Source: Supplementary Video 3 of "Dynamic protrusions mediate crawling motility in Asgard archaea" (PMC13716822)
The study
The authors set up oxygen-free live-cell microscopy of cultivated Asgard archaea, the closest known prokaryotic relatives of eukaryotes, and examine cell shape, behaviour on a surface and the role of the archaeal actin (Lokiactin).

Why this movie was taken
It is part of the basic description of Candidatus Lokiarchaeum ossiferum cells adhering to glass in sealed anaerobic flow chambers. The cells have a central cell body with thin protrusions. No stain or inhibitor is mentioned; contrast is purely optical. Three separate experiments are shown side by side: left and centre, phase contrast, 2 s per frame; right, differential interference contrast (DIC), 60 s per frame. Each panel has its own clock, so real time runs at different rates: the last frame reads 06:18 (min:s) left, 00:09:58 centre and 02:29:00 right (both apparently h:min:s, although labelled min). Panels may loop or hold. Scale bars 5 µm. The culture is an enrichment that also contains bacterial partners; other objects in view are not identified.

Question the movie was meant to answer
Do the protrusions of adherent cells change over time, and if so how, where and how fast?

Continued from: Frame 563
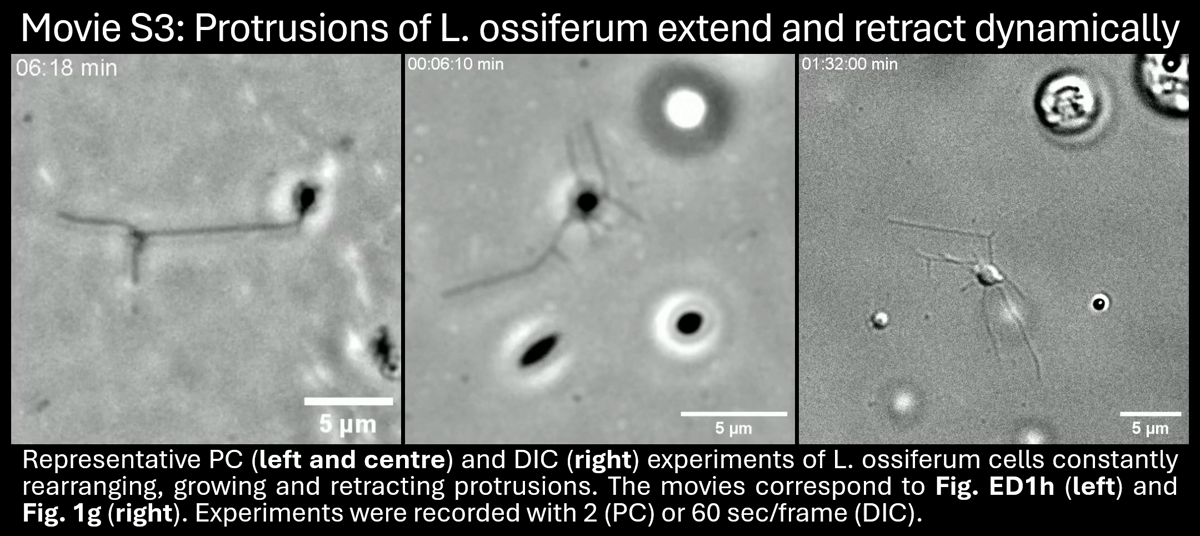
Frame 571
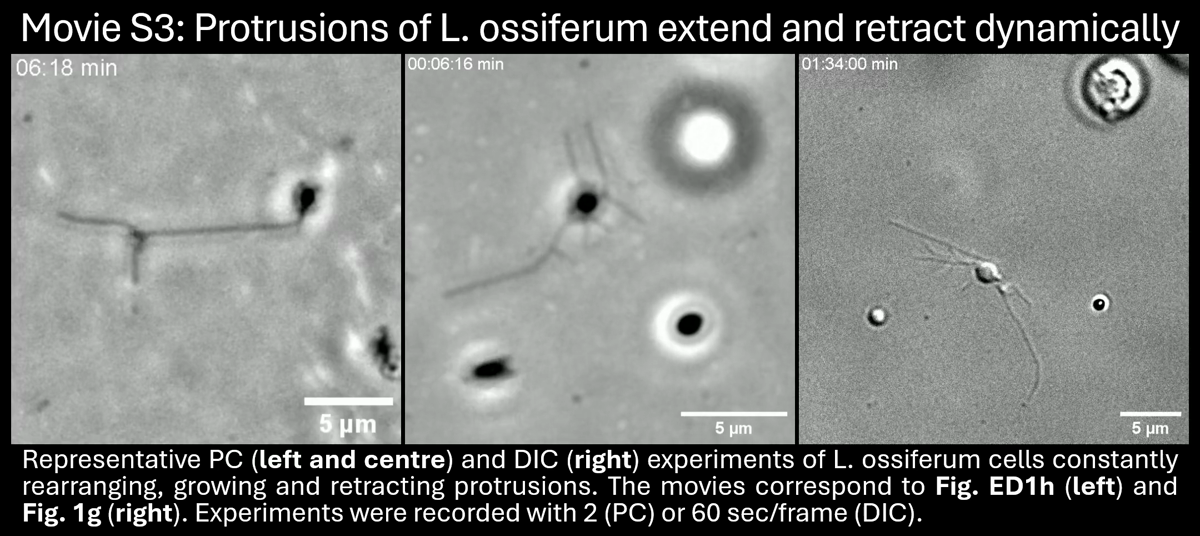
The right cell pulls its bent upper-left arm straight, which suggests that the arm is gripping the glass at its tip and is under tension. Between 92 and 93 min the sharp corner disappears while the tip stays in place, so the path from body to tip shortens from about 12 to 9 µm. This fits a held corner that let go, with the slack probably drawn in near the body, and it weakens the idea of a stiff shaft. Retraction therefore need not begin at the tip.

Below, the cell lengthens one arm from about 10 to 12 µm while its 7 µm neighbour vanishes within a minute, by withdrawal, merging or defocus. By 94 min a swelling and a short branch stand near the surviving arm's base, and the left bundle has fanned out again.

In the centre cell, the process beside the upper arm stops growing near 3.5 µm. A new process about 1 µm long projects below the body, but the other main arms hold.

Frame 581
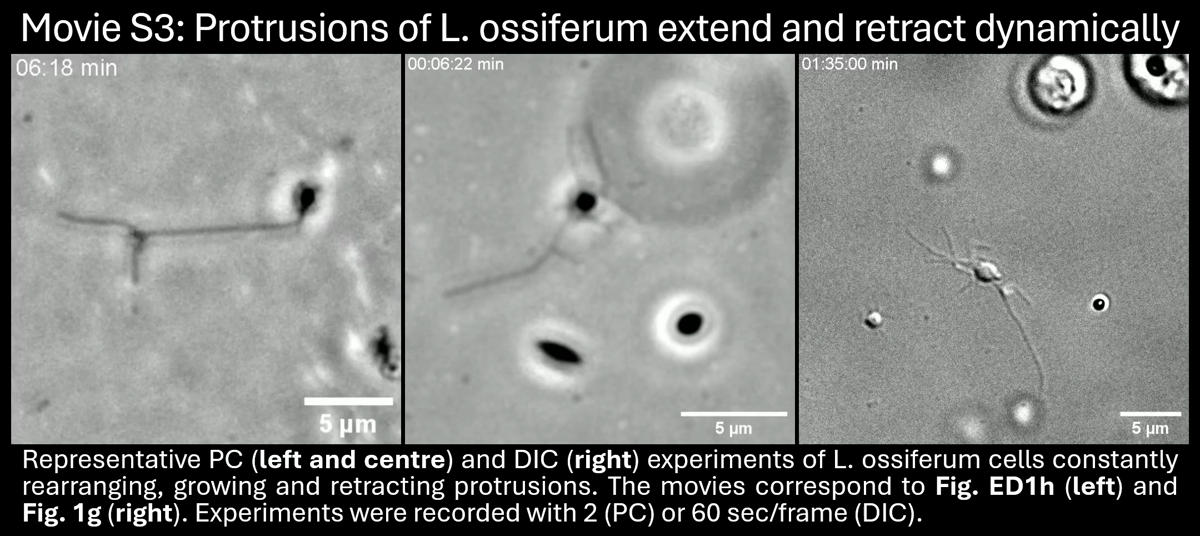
The right cell's upper-left arm gives up its reach, so the tip I took to be gripping the glass no longer holds. Over one minute the tip retreats from about 9 to 7.5 µm from the body, and the fan beside it rearranges into shorter, more splayed branches near a thickened base. Tip release followed by shortening is the simplest reading, although side branches may simply have unzipped from the shaft. Below, the long arm's end swings about 1 µm outward and its hook straightens while it loses at most 1 µm, so this is mainly a change of shape. The swelling near its base persists, and the body stays put.

In the centre cell, the side branch on the lower-left arm goes from about 0.7 to 1.6 µm in 4 s, then pivots upward within 2 s. That would need over 10 µm/min of growth, so the branch more likely swung into focus. Processes beneath the body also flick in and out of view, while the main shafts keep their lengths; the drifting object's halo only changes their contrast.

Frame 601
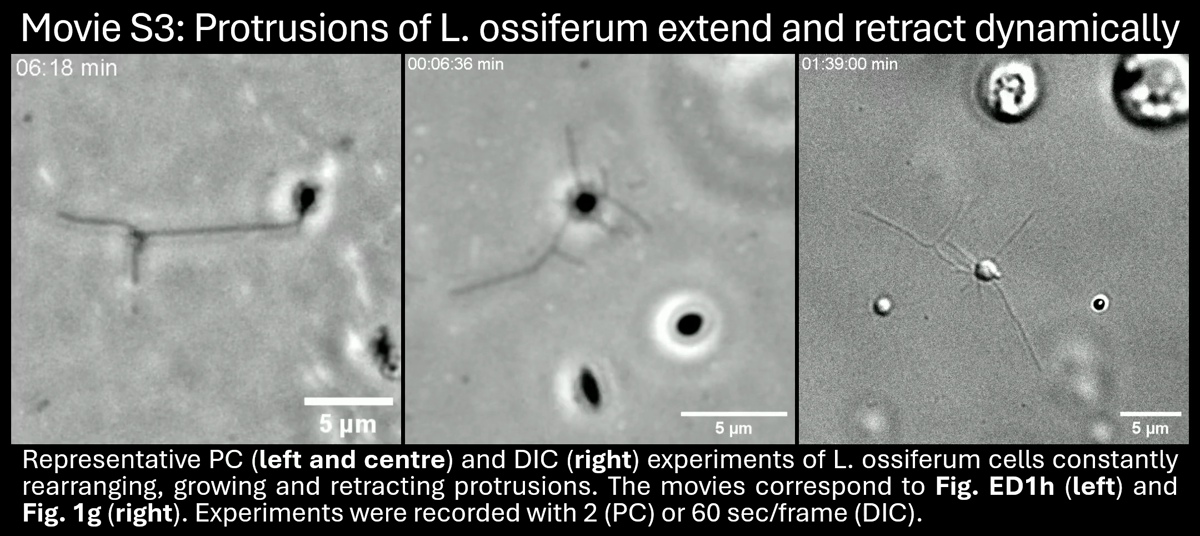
The right cell rebuilds the upper-left arm it had just shortened, and the bundle at that arm's base loosens. The arm lengthens every minute, from about 7.5 µm at 95 min to 8.3, 10, 11 and nearly 12 µm at 99. Steady gains of roughly 1 µm/min favour true extension over a folded process swinging out. By 99 min several near-parallel strands link the body to the fork, strengthening the idea that its arms are bundles of processes that zip and unzip. A new upper-right arm appears at 4–5 µm and lengthens to 6 µm, while the lower arm straightens and loses about 2 µm, and the swelling near its base is no longer evident.

In the centre cell, one upper process curls and falls from nearly 4 to 2 µm from the body within 6 s (about 20 µm/min), suggesting release or folding; its neighbour holds. The lower-left arm's side branch pivots back and forth while its shaft stays put, so its joint is flexible. The lower-right arm's apparent recovery to about 3 µm may be partly unmasking as the drifting object's halo leaves.

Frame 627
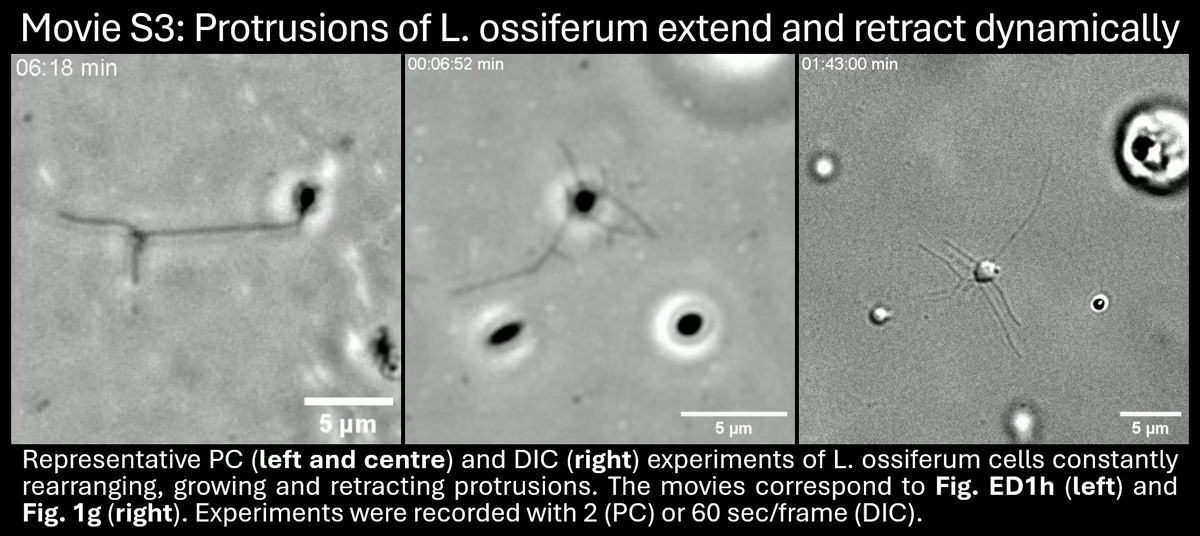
The right cell shifts reach from its upper-left arm to its upper-right one, at two quite different speeds. The upper-right arm lengthens every minute, from about 6 to 10 µm between 99 and 103 min, so true extension near 1 µm/min fits better than a folded process swinging out. The upper-left arm holds near 11 µm at 100 min, drops to about 7 µm by 101, then slips to 6 µm, suggesting that its outer part released or folded before slower withdrawal. Its joined strands form a ladder-like link, then stand as separate, nearly parallel processes by 103 min, which again fits unzipping. Below, a second process stands beside the long arm, and the pair ends near 8 and 5 µm; one-minute sampling cannot show which is the original. Such opposite changes still only fit a shared pool.

In the centre cell, a rod passes close to the lower-left arm near 06:46, yet the tip stays in place, so it is probably anchored. The lower-right arm gains at most 0.5 µm.

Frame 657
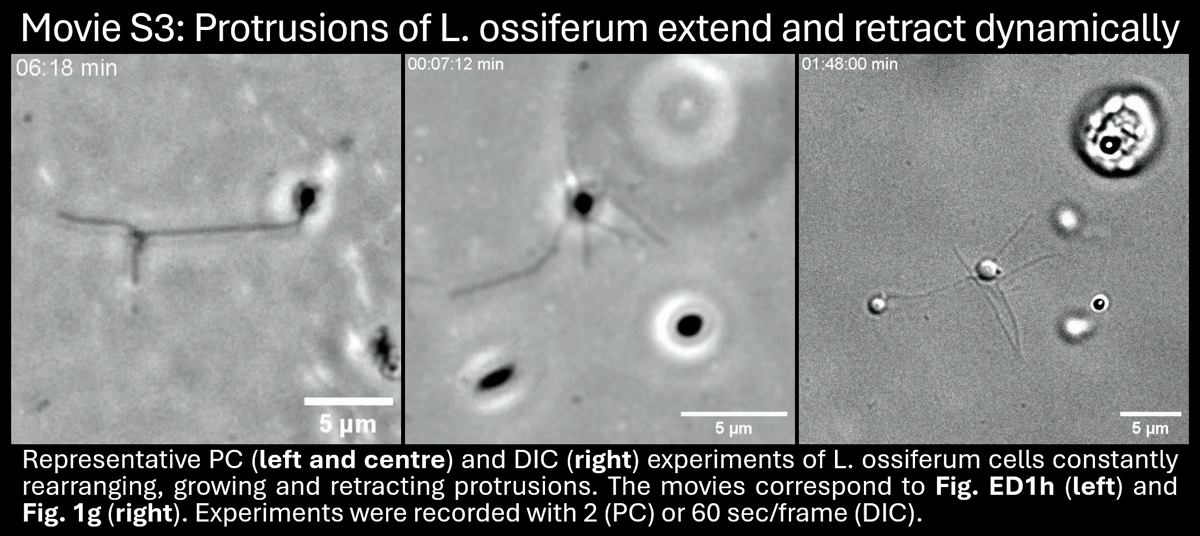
The right cell extends a new left arm while withdrawing its upper-left and upper-right ones, so its reach moves to another side without the body moving. The left arm grows from about 5 to 9 µm between 103 and 105 min and appears to end at a small round body. That body carried thin processes of its own earlier in the recording, so it may be another small archaeal cell rather than debris. By 107 min it has moved over 1 µm outward, then by 108 min it returns most of that distance. The arm may have pushed and pulled it, which would mean the tip had stuck, but drift alone could do the same. The upper-right arm peaks near 11 µm at 104 min, slips to about 9.5 by 106, then drops to roughly 6 in a minute as another process appears to its right. This slow-then-fast loss suggests release or folding. The parallel upper-left strands dwindle to one short arm.

In the centre cell, a process below the body appears by 06:56, then lengthens steadily from about 2.4 to 3 µm in 16 s (over 2 µm/min). The lower-right arm gains about 0.5 µm in 20 s, while the lower-left tip holds and its side branch disappears.

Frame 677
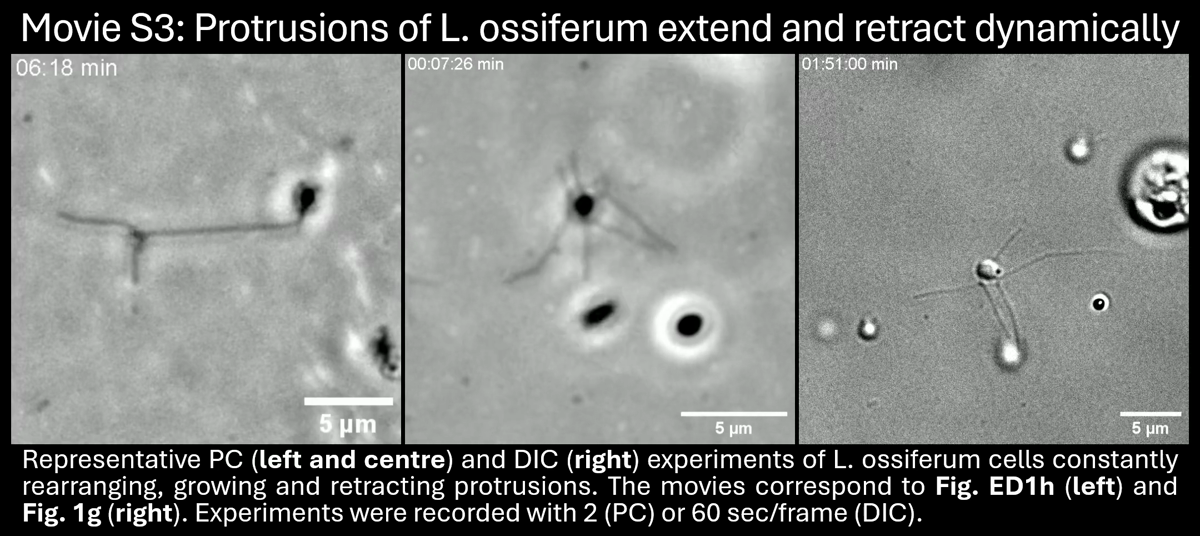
The centre cell's lower-left arm loses the hold I inferred at its tip, straight after a rod lies against it. The arm still spans about 8 µm at 07:16, with the rod touching its outer half; by 07:18 the rod is 3 µm away and the arm has dropped to about 6 µm, at least 60 µm/min, with its outer part curled. It straightens in a new direction by 07:26. Abrupt shortening with curling points to release and recoil of a taut, elastic shaft, not ordinary withdrawal, and the rod probably knocked the tip loose. Contact alone is not enough, though, because rods touched this arm at 05:10, 05:38 and 06:44 without effect. Other arms keep extending: the one below the body goes from 3 to 3.5 µm and the lower-right one gains about 0.5 µm in 14 s (both near 2 µm/min), its two strands converging toward the end.

The right cell extends its rightmost arm from about 6 to 11 µm in 3 min, while the left arm ends at 6.5 µm, nearly 5 µm short of the small round body. That body had kept wandering, so any attachment was brief or mere overlap. A bright particle now overlies the ends of the downward arms, which stay near 7 µm; capture and chance are indistinguishable.

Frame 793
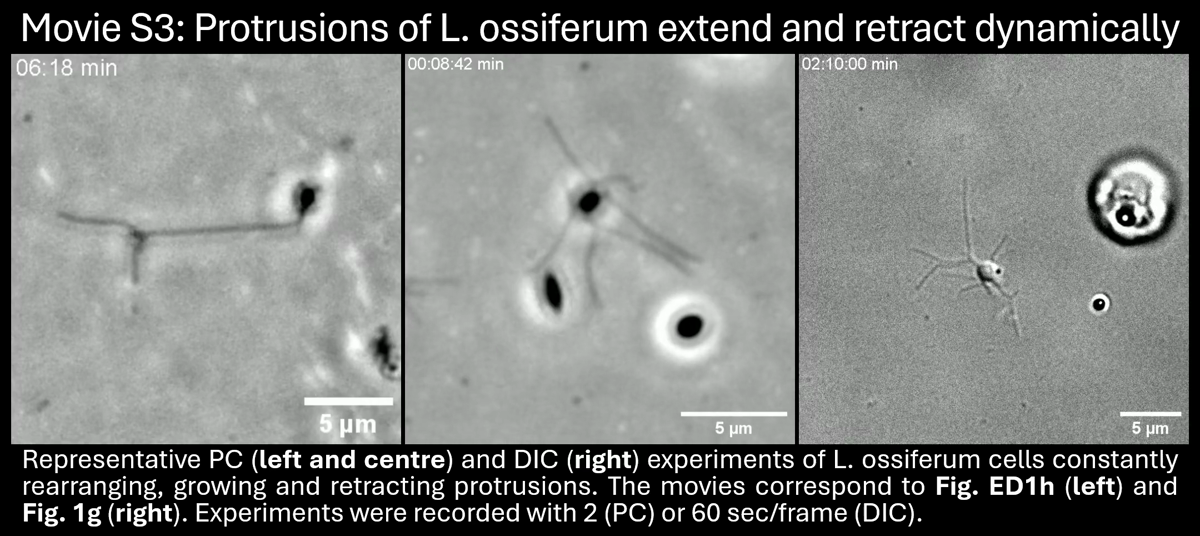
The centre cell extends several arms at once, so in this cell one arm need not shrink for another to grow; a reserve of membrane and scaffold in the body could feed them. The arm below the body lengthens from about 3.6 to 5.3 µm in a minute, then bows and stalls, while the lower-right pair goes from about 4.8 to 6 µm by 08:16, then holds. The upper arm jumps from about 2.5 to nearly 4 µm in 14 s, perhaps partly by straightening or swinging into focus. Only the lower-left arm shortens, by about 1 µm, almost all between 07:26 and 07:34, before a rod touches it at 07:38. It then keeps its length through that contact and those near 08:00 and 08:42, so this loss was the cell's own withdrawal or continued recoil.

The right cell throws out branched right-hand arms, one reaching about 14 µm by 121 min, then replaces them with a left fan of about 6 µm by 124. At 127 min it is again short-armed, then has an upward arm of about 8 µm by 130, so the swing recurs without a clear period. The bright particle is off the downward arms by 112 min, and a similar one lies over their ends again at 115, favouring chance overlap over capture.

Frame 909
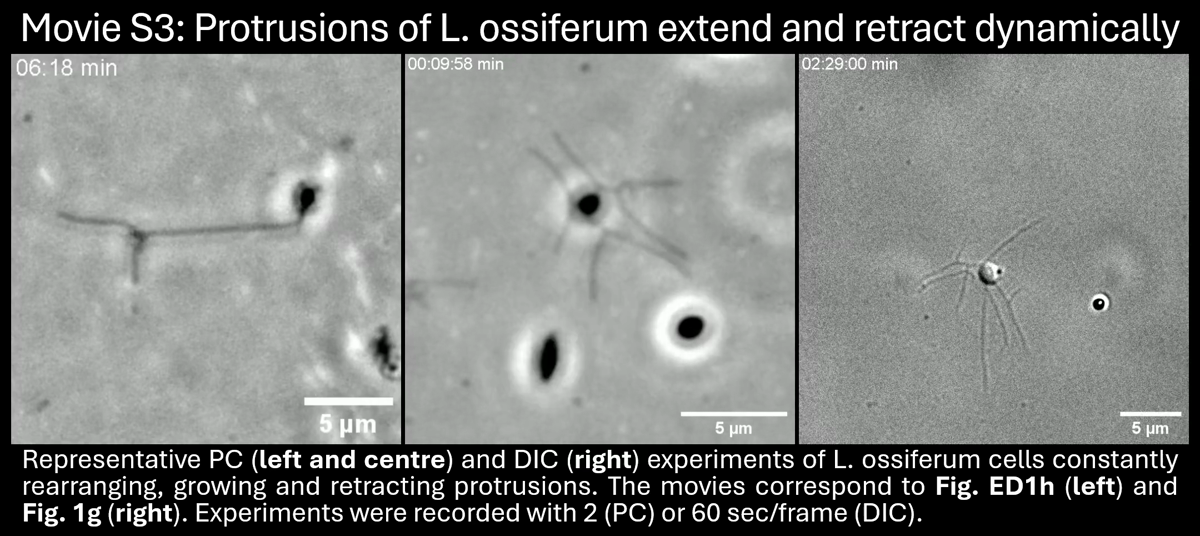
The cells keep each arm on its own programme to the end, growing some and withdrawing others from bodies that barely move. In the centre cell, a new upper-left process lengthens steadily from about 2 to 3.7 µm in 38 s (near 3 µm/min). The hooked right arm goes from about 2.5 to over 4 µm and straightens, perhaps under tension. The upper arm, almost parallel to the new process, slips back by about 0.9 µm in 26 s (2 µm/min). Neighbouring shafts can therefore move oppositely, which favours control within each arm over a signal to one whole side. The lower-left arm drops by over 1 µm within 2 s (09:24–09:26), then holds. A rod is nearby but still more than 2 µm away in both frames, so touch is not seen; so abrupt a loss again suggests release of the tip.

The right cell trades its 8 µm upward arm for downward ones of 9–11 µm, then shows a 6 µm upper-right arm by 149 min. Remodelling continues after the bulky object has left view, so its presence is not required. Growth of a few µm/min fits Lokiactin assembly, but these unlabelled recordings do not test it.

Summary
Lokiarchaeum ossiferum keeps a small, slowly shifting cell body and continually remodels thin protrusions around it. Earlier cryo-electron tomography placed Lokiactin filaments in the body and protrusions (PMC9834061), but these unlabelled recordings cannot show them. The left cell reorganised a few short arms into one long arm with side spurs, about 7 to 11 µm between 01:52 and 03:44 and 14 µm by 04:40. Its body jumped over 1 µm toward that arm. A spur first moved outward with the shaft, but later spurs were replaced by new ones farther out. The centre cell built a long lower-left arm, which recoiled at 07:16–07:18 just after a rod touched it and later shortened, while arms below, right and upper left grew through 09:58. The right cell repeatedly changed which side carried its longest arms over 149 min, passing through short-armed states near 18, 60–62 and 127 min. Some arms behaved as bundles that zipped and unzipped. The centre body stayed within about 0.4 µm of its start and the others within 2–3 µm, small beside arms of up to 16 µm, so the cells were probably anchored, though not rigidly. What drives extension, and what it does for the cell, remain guesses.

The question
The movie clearly answers whether protrusions change: all three cells extend, withdraw, bend and branch them. It partly answers where and how fast. Changes occur on any side and arm by arm; neighbouring arms moved oppositely in the right cell (84–87 min) and the centre cell (at the end). Sustained growth runs at about 1.5–3 µm/min in the centre cell (00:00–03:44, 05:48–06:10, 09:20–09:58) and 1–2 µm/min in the right cell (0–6, 40–46, 84–90, 95–103 min). Slow shortening is similar, while abrupt losses of 1–2 µm within 2 s (02:16, 05:32, 07:16, 09:24; 30–60 µm/min) probably reflect release or folding. One-minute sampling and defocus blur right-cell rates. The movie does not identify the mechanism; in companion videos of the study, the actin stain FastAct labels arms and high doses of the actin drug swinholide A leave them curved and wavy, which points to Lokiactin. The left recording ends at 06:18.

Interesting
First, the left cell's spur moved about 3.5 µm outward with the shaft (01:52–03:44), but near 04:22 and 04:52 new spurs sprouted farther out as older ones folded back and vanished. The early motion could mean the shaft is fed from its base, unlike tip-growing filopodia in many eukaryotes; the later turnover shows that spurs are not fixed marks. Confidence is low, since processes could slide together. Bleaching marks on a labelled membrane or Lokiactin would show where material is added.

Second, the centre cell's lower-left arm curled and lost about 2 µm within 2 s of a rod lying against it (07:16–07:18), though earlier touches did nothing, and the right cell's bent arm straightened while its tip held (92–93 min). Arms may be tensed, elastic tethers with breakable adhesions. Confidence is moderate; defocus could mimic release. Interference reflection or TIRF imaging, plus optical-tweezer pulling, would test it.

Third, the right cell's long arms often replaced one another, which might reflect a limited shared pool of membrane or Lokiactin. Confidence is low, because that cell also held or grew two long arms together (29–30 and 43–47 min) and the centre cell grew several at once (07:26–08:42). Tracking all arm lengths in 3D at faster sampling, with and without swinholide A, would test for compensation.

